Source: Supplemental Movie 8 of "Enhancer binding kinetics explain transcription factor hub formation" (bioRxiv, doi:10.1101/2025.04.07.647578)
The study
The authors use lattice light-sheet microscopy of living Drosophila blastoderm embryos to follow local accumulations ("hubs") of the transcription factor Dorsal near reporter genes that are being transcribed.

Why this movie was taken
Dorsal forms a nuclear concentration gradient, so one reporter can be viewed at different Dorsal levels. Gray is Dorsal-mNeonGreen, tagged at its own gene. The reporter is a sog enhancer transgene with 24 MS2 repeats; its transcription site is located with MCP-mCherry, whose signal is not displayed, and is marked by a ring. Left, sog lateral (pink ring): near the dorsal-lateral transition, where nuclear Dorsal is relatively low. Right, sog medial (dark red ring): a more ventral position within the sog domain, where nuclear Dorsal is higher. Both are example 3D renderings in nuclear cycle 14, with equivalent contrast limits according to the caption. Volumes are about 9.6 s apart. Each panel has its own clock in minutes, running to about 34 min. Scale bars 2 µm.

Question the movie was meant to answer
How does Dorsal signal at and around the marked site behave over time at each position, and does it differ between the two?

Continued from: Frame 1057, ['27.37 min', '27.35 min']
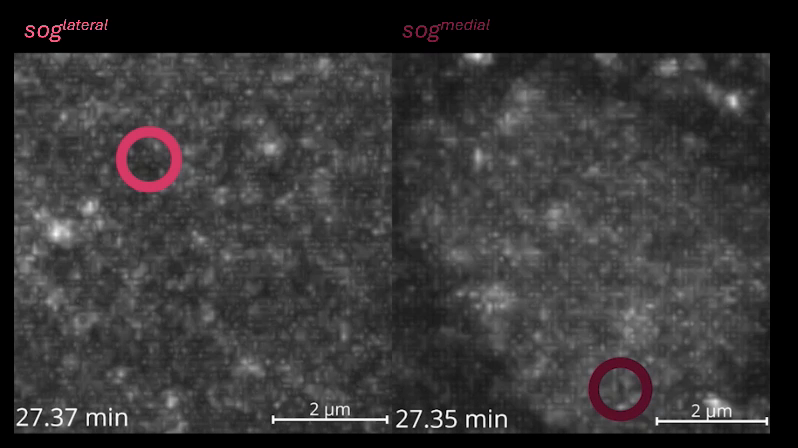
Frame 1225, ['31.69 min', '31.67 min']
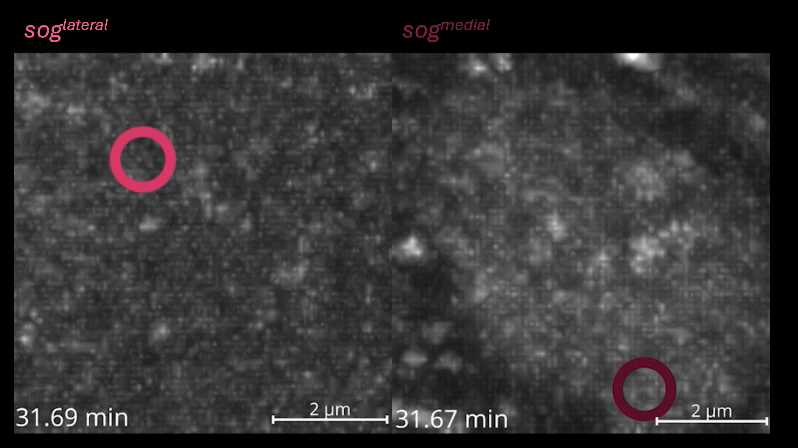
Dorsal shows little enrichment inside either ring, and the rings no longer give good evidence of transcription. The lateral ring stays at its held position, so low Dorsal there says little about the gene. Small puncta appear inside it at 30.25 min beside a brighter patch just outside, and are gone within two volumes. Clusters across this nucleus also look weaker and finer than at 27.37 min, and its Dorsal no longer stands out from its surroundings; reduced nuclear Dorsal or binding, bleaching or depth could contribute.

At the medial gene, whose ring still moves, Dorsal forms a small bright punctum inside at 27.99 min, gone by 28.79 min. Such enrichment is rare here. From about 30.5 min this ring too stops, while the nucleus around it keeps shifting slightly, so it is probably held as well. Mid-nucleus, a bright cluster persists or re-forms from 27.99 to 29.11 min, weakens, and a patch is nearby again at 31.67 min. This partly revives my favoured-region idea, though its locus is unknown. The intense body at the nuclear edge at 31.03 min is probably cytoplasmic.

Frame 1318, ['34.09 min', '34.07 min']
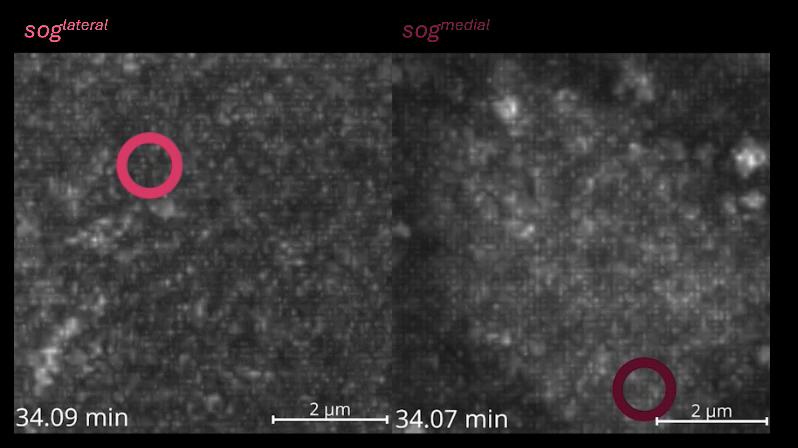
Dorsal stays near background inside both rings through the end, but neither ring now moves with its nucleus, so this interval does not test Dorsal at sog. The lateral ring still only jitters by about 0.1 µm and the medial one is exactly fixed while its nuclear outline shifts. Both are probably last known positions, and the reporters may or may not still be transcribing. In the lateral view, short-lived clusters re-form roughly 1.5–4 µm from the ring, ending as elongated patches. If they are nuclear, Dorsal can still cluster here; they might instead mark peripheral or cytoplasmic Dorsal.

In the medial nucleus a mid-nuclear cluster at 32.15 min disperses, one is nearby again at 33.11 min, and the region ends fine-grained, so any favoured binding there is intermittent. Intense bodies come and go near the nuclear edge and are probably cytoplasmic.

Overall, while its ring is informative, the lateral gene is visited repeatedly by Dorsal, often for one to three volumes, most often in the first 13 min and strongly as late as 20.5 min. The more ventral nucleus brings no stronger hub in this single pair.

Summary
Dorsal enters nuclei freed of Cactus, binds enhancers such as sog with partners, and can gather in local clusters while polymerase makes RNA. The medial nucleus filled with Dorsal from about 0.3 to 3 min, as expected after mitosis, then swelled and slowly dimmed. The lateral nucleus was modestly brighter than its surroundings early and indistinguishable from them by about 22 min. Unmarked clusters formed and rearranged in both nuclei before any ring appeared.

The lateral reporter was marked from 1.76 min. Dorsal gathered there strongly at 2.08, 2.72, 3.36, 4.00–4.16, 5.28–5.60, 8.64 and 11.84–12.00 min, with a minute of fluctuating enrichment from about 9.1 min, and briefly at 15.05, 19.85–20.01 and 20.49 min. The medial reporter was marked from 5.60 min, with small enrichments at 8.96–9.44, 12.32, 13.12 and 16.32 min. The lateral ring is effectively static from about 24.5 min and the medial ring from about 30.5 min, so later signal inside them says little about sog.

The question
Largely yes for this pair. At the lateral site Dorsal is intermittent: it often rises and falls within one to three volumes (2.08–2.24, 2.72–2.88, 15.05 min) and returns after gaps (5.28, 20.01 min). Before 10 min it exceeds 1.3 times its local surroundings in about half of volumes, against about a fifth at neighbouring positions, so this is not just general clustering. At the medial site such enrichment appears in about one volume in twenty, close to its neighbours. Even in displayed brightness the medial site is no brighter than the lateral one through about 14 min, so a brighter nuclear background alone does not explain the difference. Part of the lateral excess covers a wider Dorsal-rich neighbourhood, since positions the ring held a minute earlier or later are also bright. Depth is projected and there is one nucleus per position, so the difference needs many nuclei, measured against random nuclear sites in three dimensions.

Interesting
First, lateral visits thin out after about 13 min and nuclear Dorsal fades, yet strong visits recur at 20.0–20.5 min, before the ring stops following the gene. Bicoid hubs also visit active hunchback only rarely and transiently, and hit-and-run activation was proposed (PMC6307861). Here the rings cannot test whether RNA outlasts Dorsal, because the authors' own sog tracking example shows rings with no visible MCP spot. Confidence in the recurrence is good, in its meaning low; plotting MCP intensity with Dorsal in every volume would test it.

Second, the medial ring appears nearly 4 min after the lateral one although that nucleus held more Dorsal from about 2.7 min. Random promoter onset or different nuclear ages could explain it; the lateral nucleus already contained Dorsal when the medial one was only forming. The delay between rings is clear, its cause is not; onset times aligned to mitosis across many nuclei would tell.

Third, Dorsal looks coarsely clustered early (2.40, 4.64 min) and finer and dimmer late (18.7, 34 min) in both nuclei. In other embryos the DNA-associated Dorsal pool falls in cycle 14 to a steady level (PMC12947891). Chromatin opening or changing Zelda-assisted binding could contribute, as could bleaching, swelling or depth. Confidence is low; embryos first imaged late in the cycle, and single-molecule tracking with and without Zelda, would separate these.

